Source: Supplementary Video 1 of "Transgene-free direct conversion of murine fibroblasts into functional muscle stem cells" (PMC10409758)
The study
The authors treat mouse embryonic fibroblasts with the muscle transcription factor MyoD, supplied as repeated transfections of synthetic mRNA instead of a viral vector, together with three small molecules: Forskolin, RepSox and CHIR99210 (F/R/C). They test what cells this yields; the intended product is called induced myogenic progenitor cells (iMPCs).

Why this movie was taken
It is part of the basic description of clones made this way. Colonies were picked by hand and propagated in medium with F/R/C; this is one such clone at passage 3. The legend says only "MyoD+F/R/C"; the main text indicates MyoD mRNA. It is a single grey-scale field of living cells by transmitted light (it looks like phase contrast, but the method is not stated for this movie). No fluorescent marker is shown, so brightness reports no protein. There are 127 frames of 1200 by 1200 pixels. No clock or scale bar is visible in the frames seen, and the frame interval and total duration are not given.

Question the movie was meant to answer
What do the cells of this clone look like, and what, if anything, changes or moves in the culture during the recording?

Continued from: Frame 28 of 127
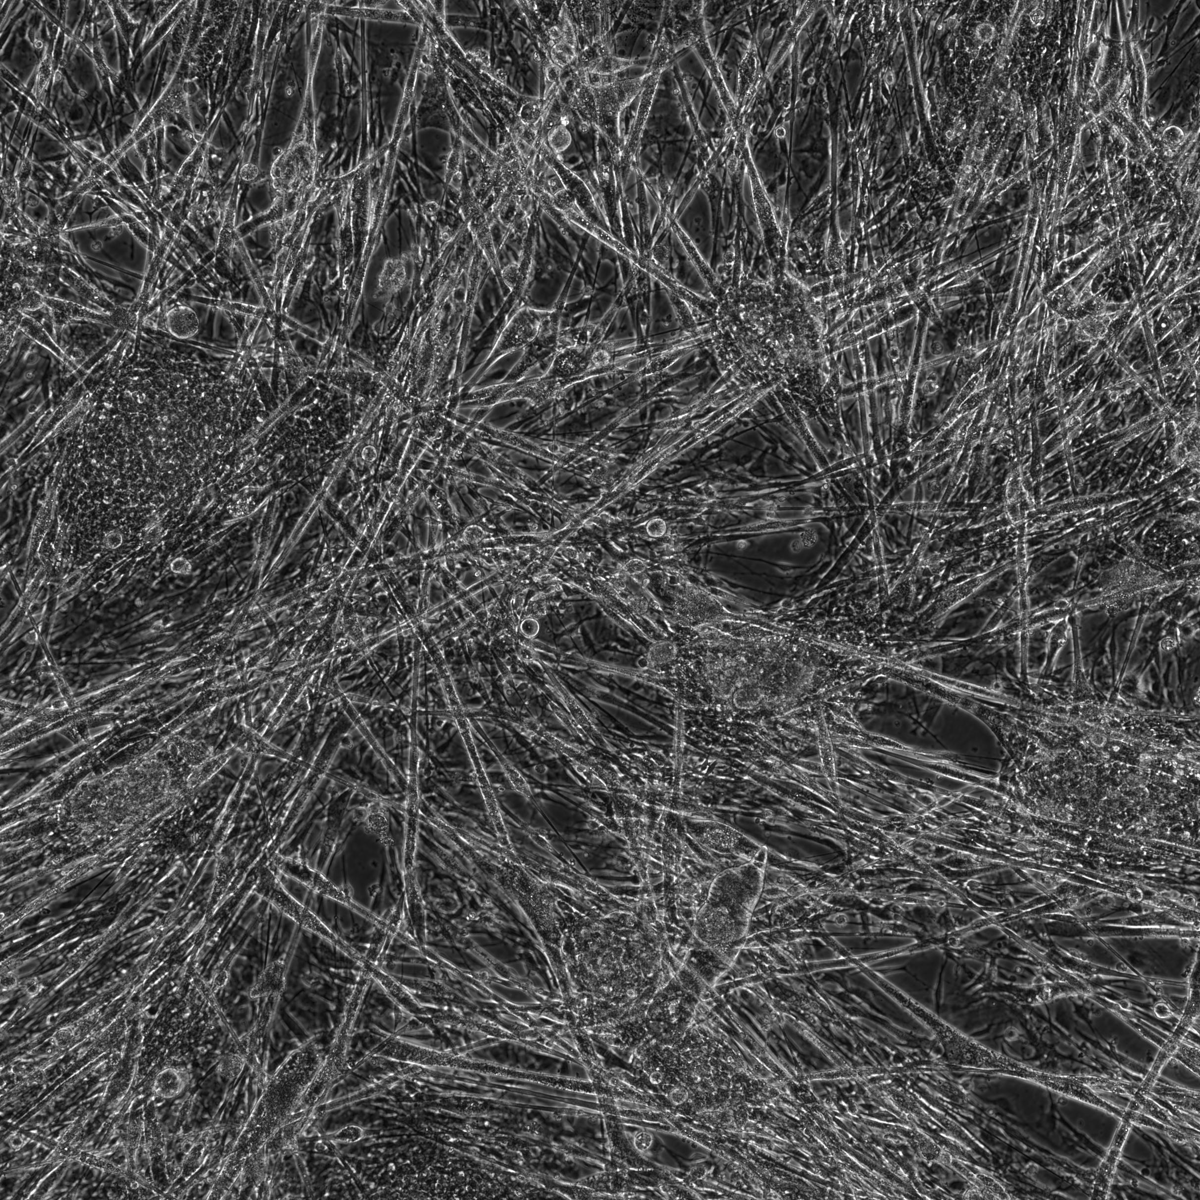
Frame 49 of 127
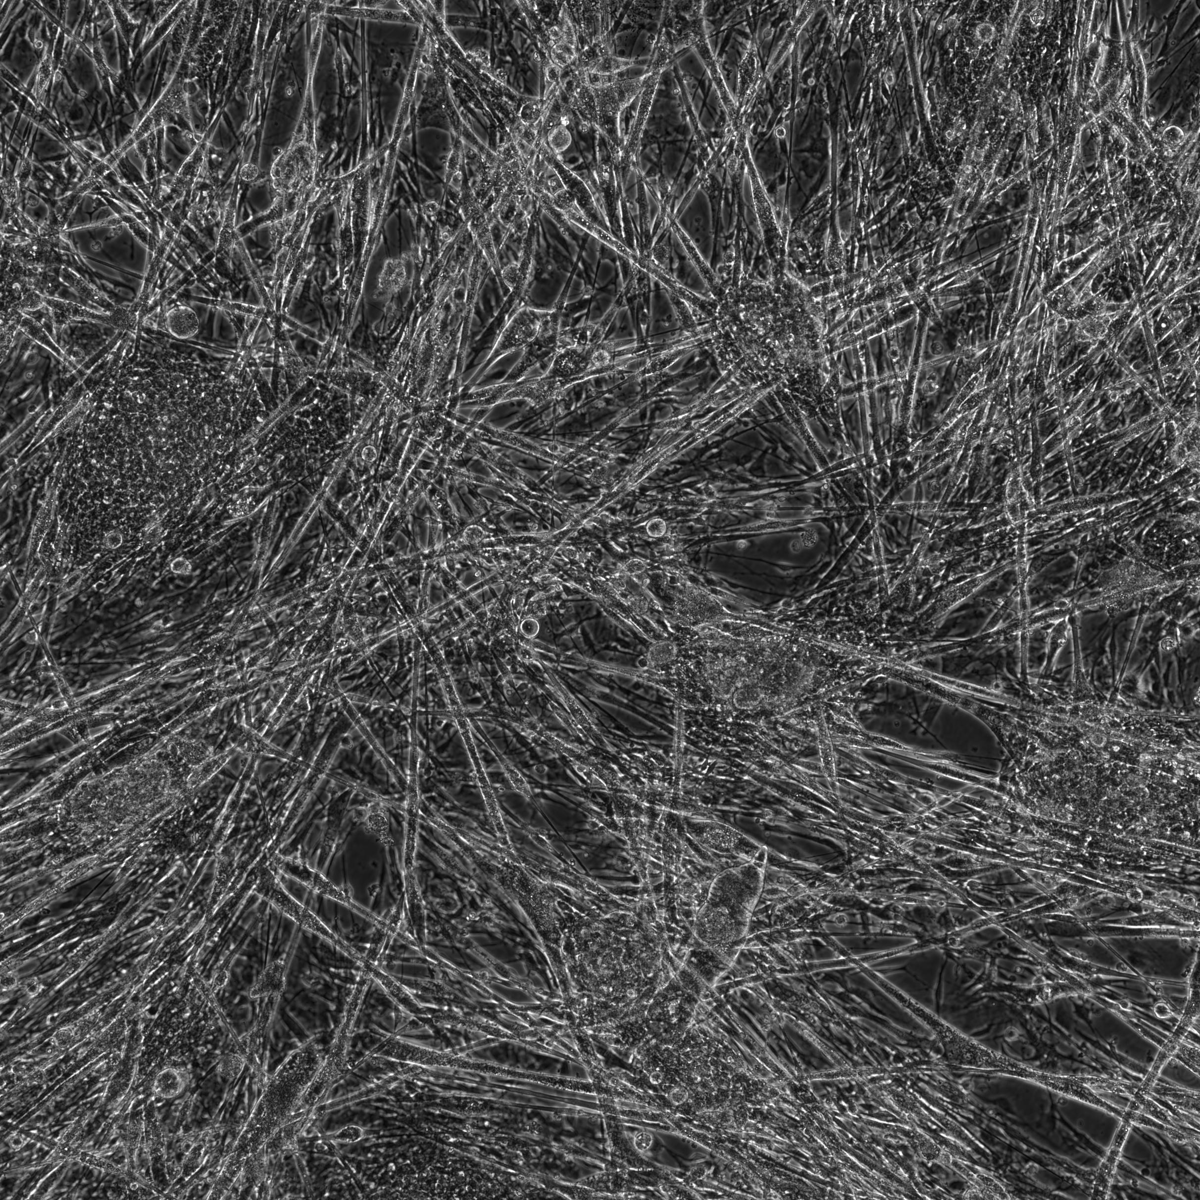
The network keeps its rhythm, beating around frames 32, 37, 43 and 48, and at frame 49 it is partway through relaxing. The fan, the edge cluster and the oblique bundle contract on each beat with the same extent and return to the same resting positions, so there is no sign of fatigue or of a lasting contracture.

The sporadic groups fire less often. The central tangle contracts once, at frames 31–32, and the pair of bundles flanking the pointed sac once, around frames 38–40. The long bundle between the granular patch and the small gap stays at rest apart from slight tugs.

The steady interval points to a stable source of excitation. A few myotubes may depolarise slowly and fire again once their channels recover, with the rest following. The two sac-flanking bundles still move as a pair, which suggests one branched or coupled unit. Complete relaxation implies that calcium is probably cleared between beats.

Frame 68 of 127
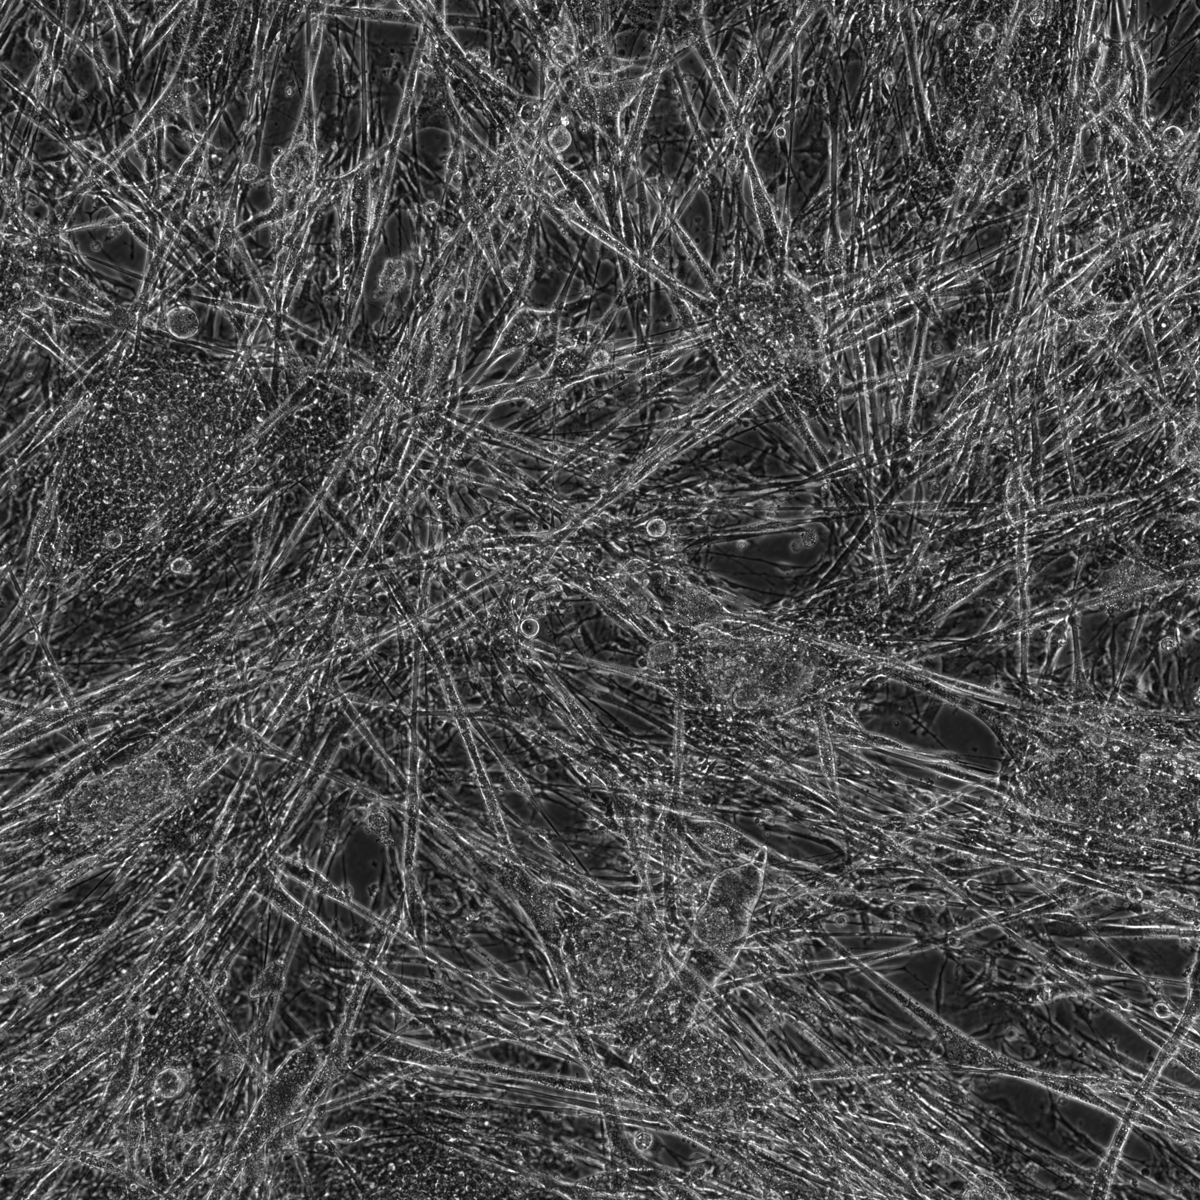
The network beats around frames 53, 58 and 64 and is beginning another beat at frame 68. At that last frame the oblique bundle is already fully displaced while the fan has only started to move. Its lead is therefore repeatable, as if it lies closer to where excitation begins or shortens faster once excited.

The long bundle between the granular patch and the small gap makes its second large contraction at frames 54–56, over 30 frames after its first, and relaxes completely. It starts just after a network beat. That timing could be chance, or the network could push it past threshold through a slight pull or a small electrical current. The central tangle and the sac-flanking bundles make no contraction of their own here.

The mat's attachments withstand this repeated work: gaps keep their outlines, rounded cells stay in place and no fibre visibly tears free. Division, migration and fusion remain absent.

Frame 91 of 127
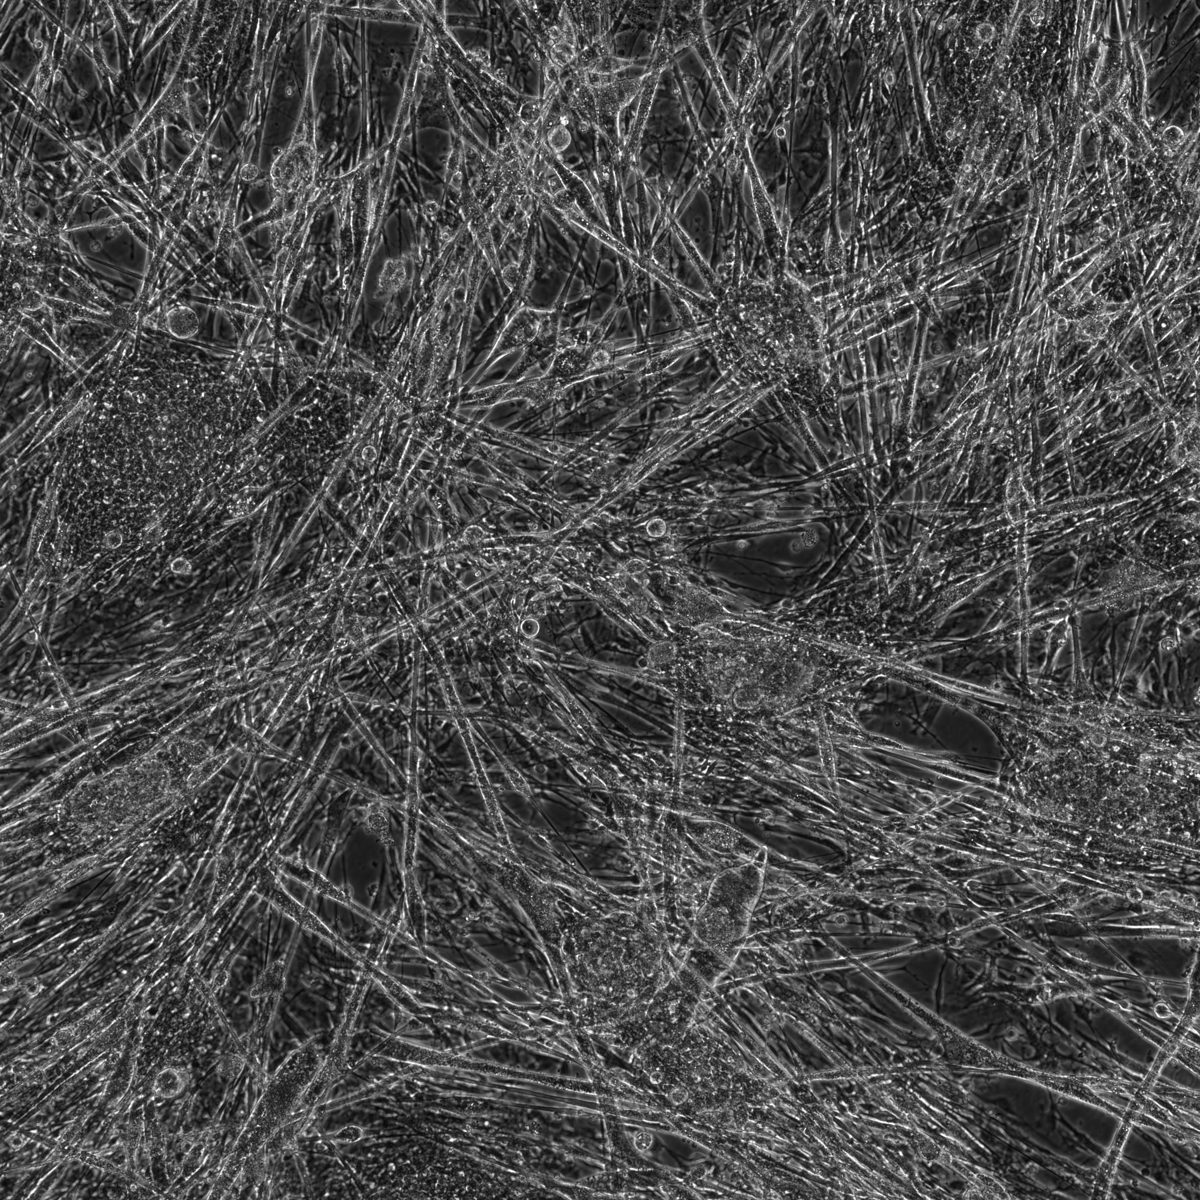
The network continues at the same pace, beating around frames 69, 74, 80 and 85, and frame 91 itself falls inside a beat. Its extent is unchanged and it returns fully each time, so calcium clearance and energy supply appear to keep up with repeated contraction.

A further group becomes active: fibres along the margin of the large granular area contract at frames 81–83, having moved little before. The central tangle fires again at frames 86–88 after a long silence. The long bundle between the granular patch and the small gap has just begun its third large contraction at frame 91. Each of these starts close to or just after a network beat.

The pattern suggests sporadic fibres that sit near threshold and are sometimes recruited by the rhythmic ones, though shared mechanical pulling could do the same. No rounded cell divides or joins a fibre, and the stretch says nothing about whether dividing progenitors persist.

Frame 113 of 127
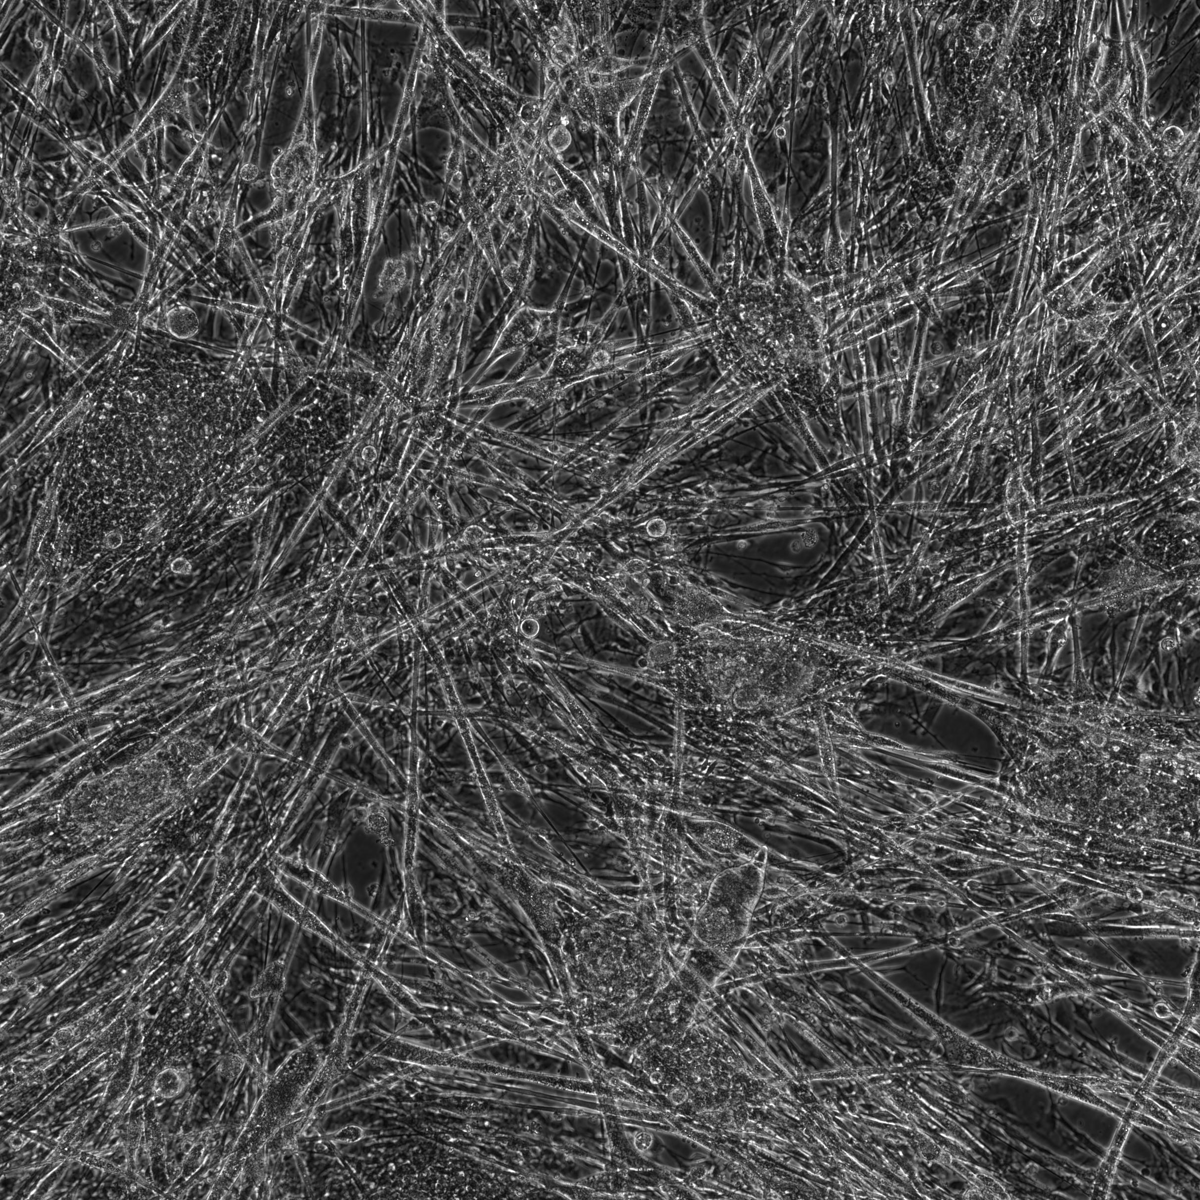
The network beats around frames 96, 101, 107 and 112, and at frame 113 it is relaxing. The interval and the extent of movement are the same as earlier, so the pacing is stable rather than running down.

The long bundle between the granular patch and the small gap completes its third contraction, peaking at frame 92 and returning to rest within a few frames. Its contractions have been more than 30 frames apart, far slower than the network's rhythm. The fibres along the margin of the large granular area contract a second time at frames 96–98. The same mat therefore supports fast regular and slow sporadic activity, as expected if groups of myotubes differ in excitability or in how well they are coupled.

The cell-free gap, the isolated rounded cells and the texture of the granular patches hardly change. The recording is therefore probably too short to judge migration, division or fusion, or whether the clone still contains cycling progenitors.

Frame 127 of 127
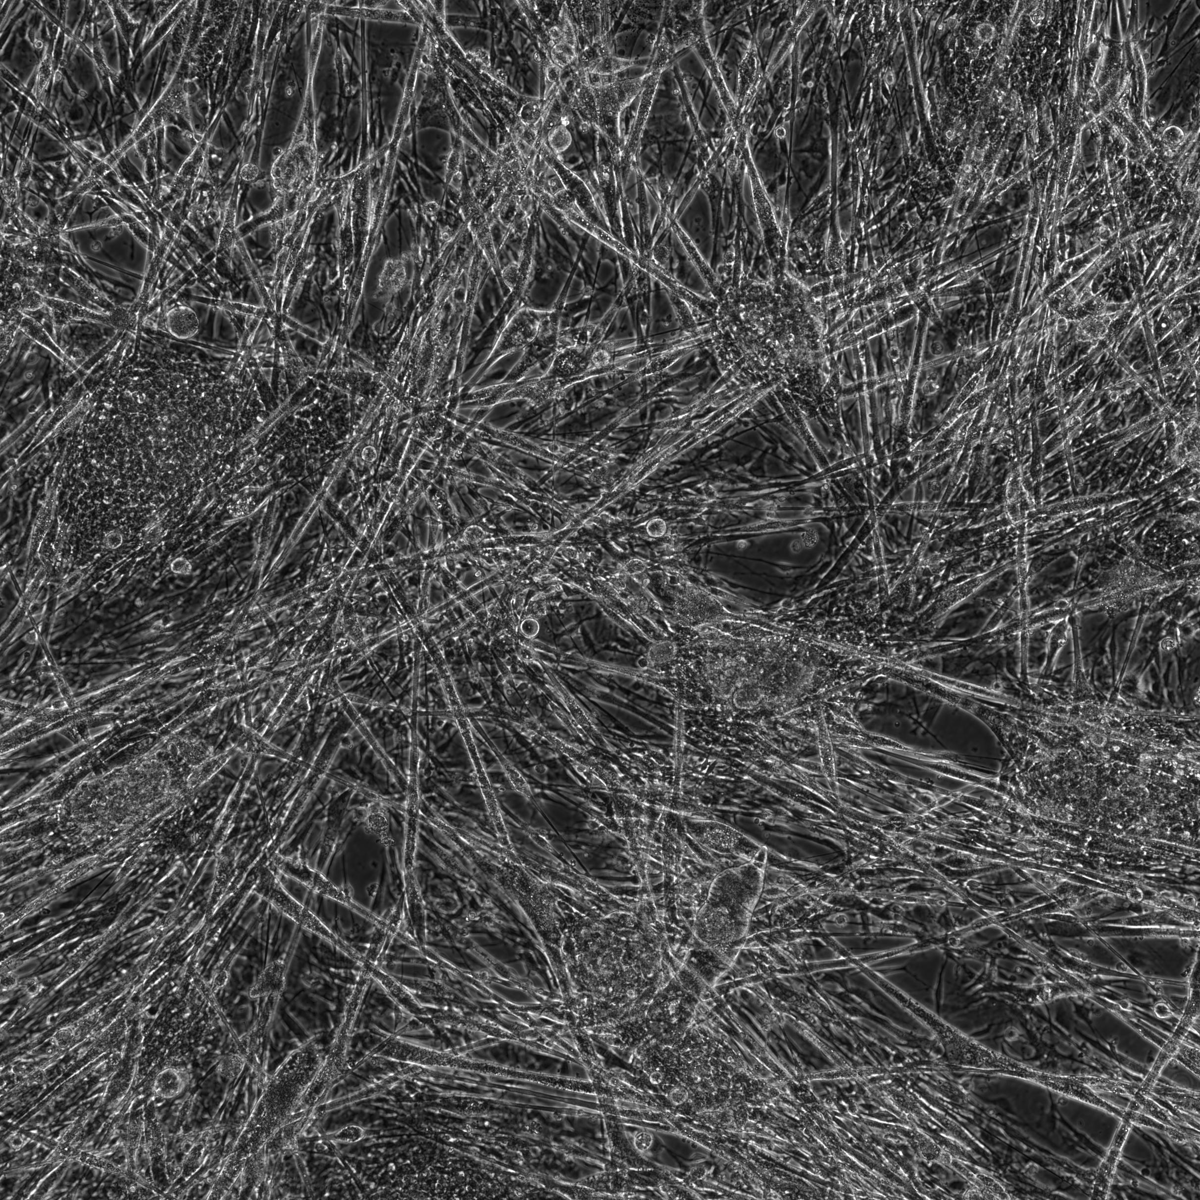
The clone is still beating when the recording stops. The network contracts around frames 117 and 123, and at frame 127 another beat is starting, with the oblique bundle again fully displaced before the fan has moved far. The fibres along the margin of the large granular area contract once more at frames 118–120, just after a network beat.

The fibres thus behave as excitable muscle, contracting and relaxing repeatedly from the first frames to the last without a stimulus described. That requires excitation, calcium release and a working actin–myosin apparatus in at least part of the clone; no calcium signal or sarcomere is visible here, so those steps are inferred. Calcium imaging or blocking myosin would confirm them.

Between beats the bundles, gaps and rounded cells lie where they did at the start, so the attachments survive the work. No division, migration or fusion is visible, and this short recording cannot show whether cycling progenitors persist.

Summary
This clone forms a layered mat of myotube-like fibres that twitches rhythmically from the first frame to the last. Frame 1 falls inside a beat, 23 beats follow between frames 6 and 123, and another is starting at frame 127. The mean interval is 5.3 frames and varies by only about 3%. On each beat about a fifth of the field moves: the fan beside the granular patch, a cluster at the edge of the field, an oblique bundle and several others, all within about a frame. Most gaps, isolated rounded cells and intervening fibres stay still, so stage motion or refocusing cannot explain it. Four other groups contract at irregular times. The likeliest cause is spontaneous excitation: myotubes depolarise, calcium leaves the sarcoplasmic reticulum, actin and myosin pull, and calcium re-uptake with elastic recoil restores them. The mat relaxes fully between beats and shows no lasting remodelling, division, fusion or migration.

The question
The movie answers it well for appearance and movement. The cells are mostly long, bundled fibres, with granular patches, a few rounded cells and open gaps. What moves is a distributed network that contracts and relaxes regularly, plus sporadic fibre groups. This strongly supports a functional contractile apparatus in at least part of the clone. Some moving fibres may be passive: much of the motion is sideways, and shortened stretches of a few per cent lie beside lengthened ones. Without a frame interval no beating rate can be given, and without a scale no distance. Calcium, sarcomeres, multinucleation and progenitor identity are not shown.

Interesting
First, separated fibres beat together, with no nerve or stimulation mentioned. In rat myotube cultures, spontaneous electrical bursts are also nearly synchronous across the dish, and electrical coupling or branched myotubes were proposed (PMC5095645). Here a shared pacemaker, gap junctions, incomplete fusion or mechanical pull could each contribute, and Forskolin-raised cAMP may favour pacing. I am confident of the synchrony, unsure of the mechanism. Timed calcium imaging, tetrodotoxin, gap-junction block and Forskolin withdrawal would test it.

Second, the sporadic contractions seem tied to the rhythm. They occur at 12 separate times, and 11 of these peak one to two frames after a network beat, where chance would put roughly a fifth to two fifths. The long bundle beside the granular patch fires only around frames 23, 55 and 92. Near-threshold fibres may be recruited by current or stretch from the network. Confidence is moderate, because the events are few. Stimulating one bundle while recording calcium in another would separate the routes.

Third, the oblique bundle returns within about a frame, while most of the network stays displaced for about two. It may clear calcium faster, have more mature sarcomeres, or be held by stiffer neighbours. The difference recurs on most beats, but its cause is a guess. Faster imaging with calcium, followed by α-actinin and myosin staining of the same fibres, would distinguish these.

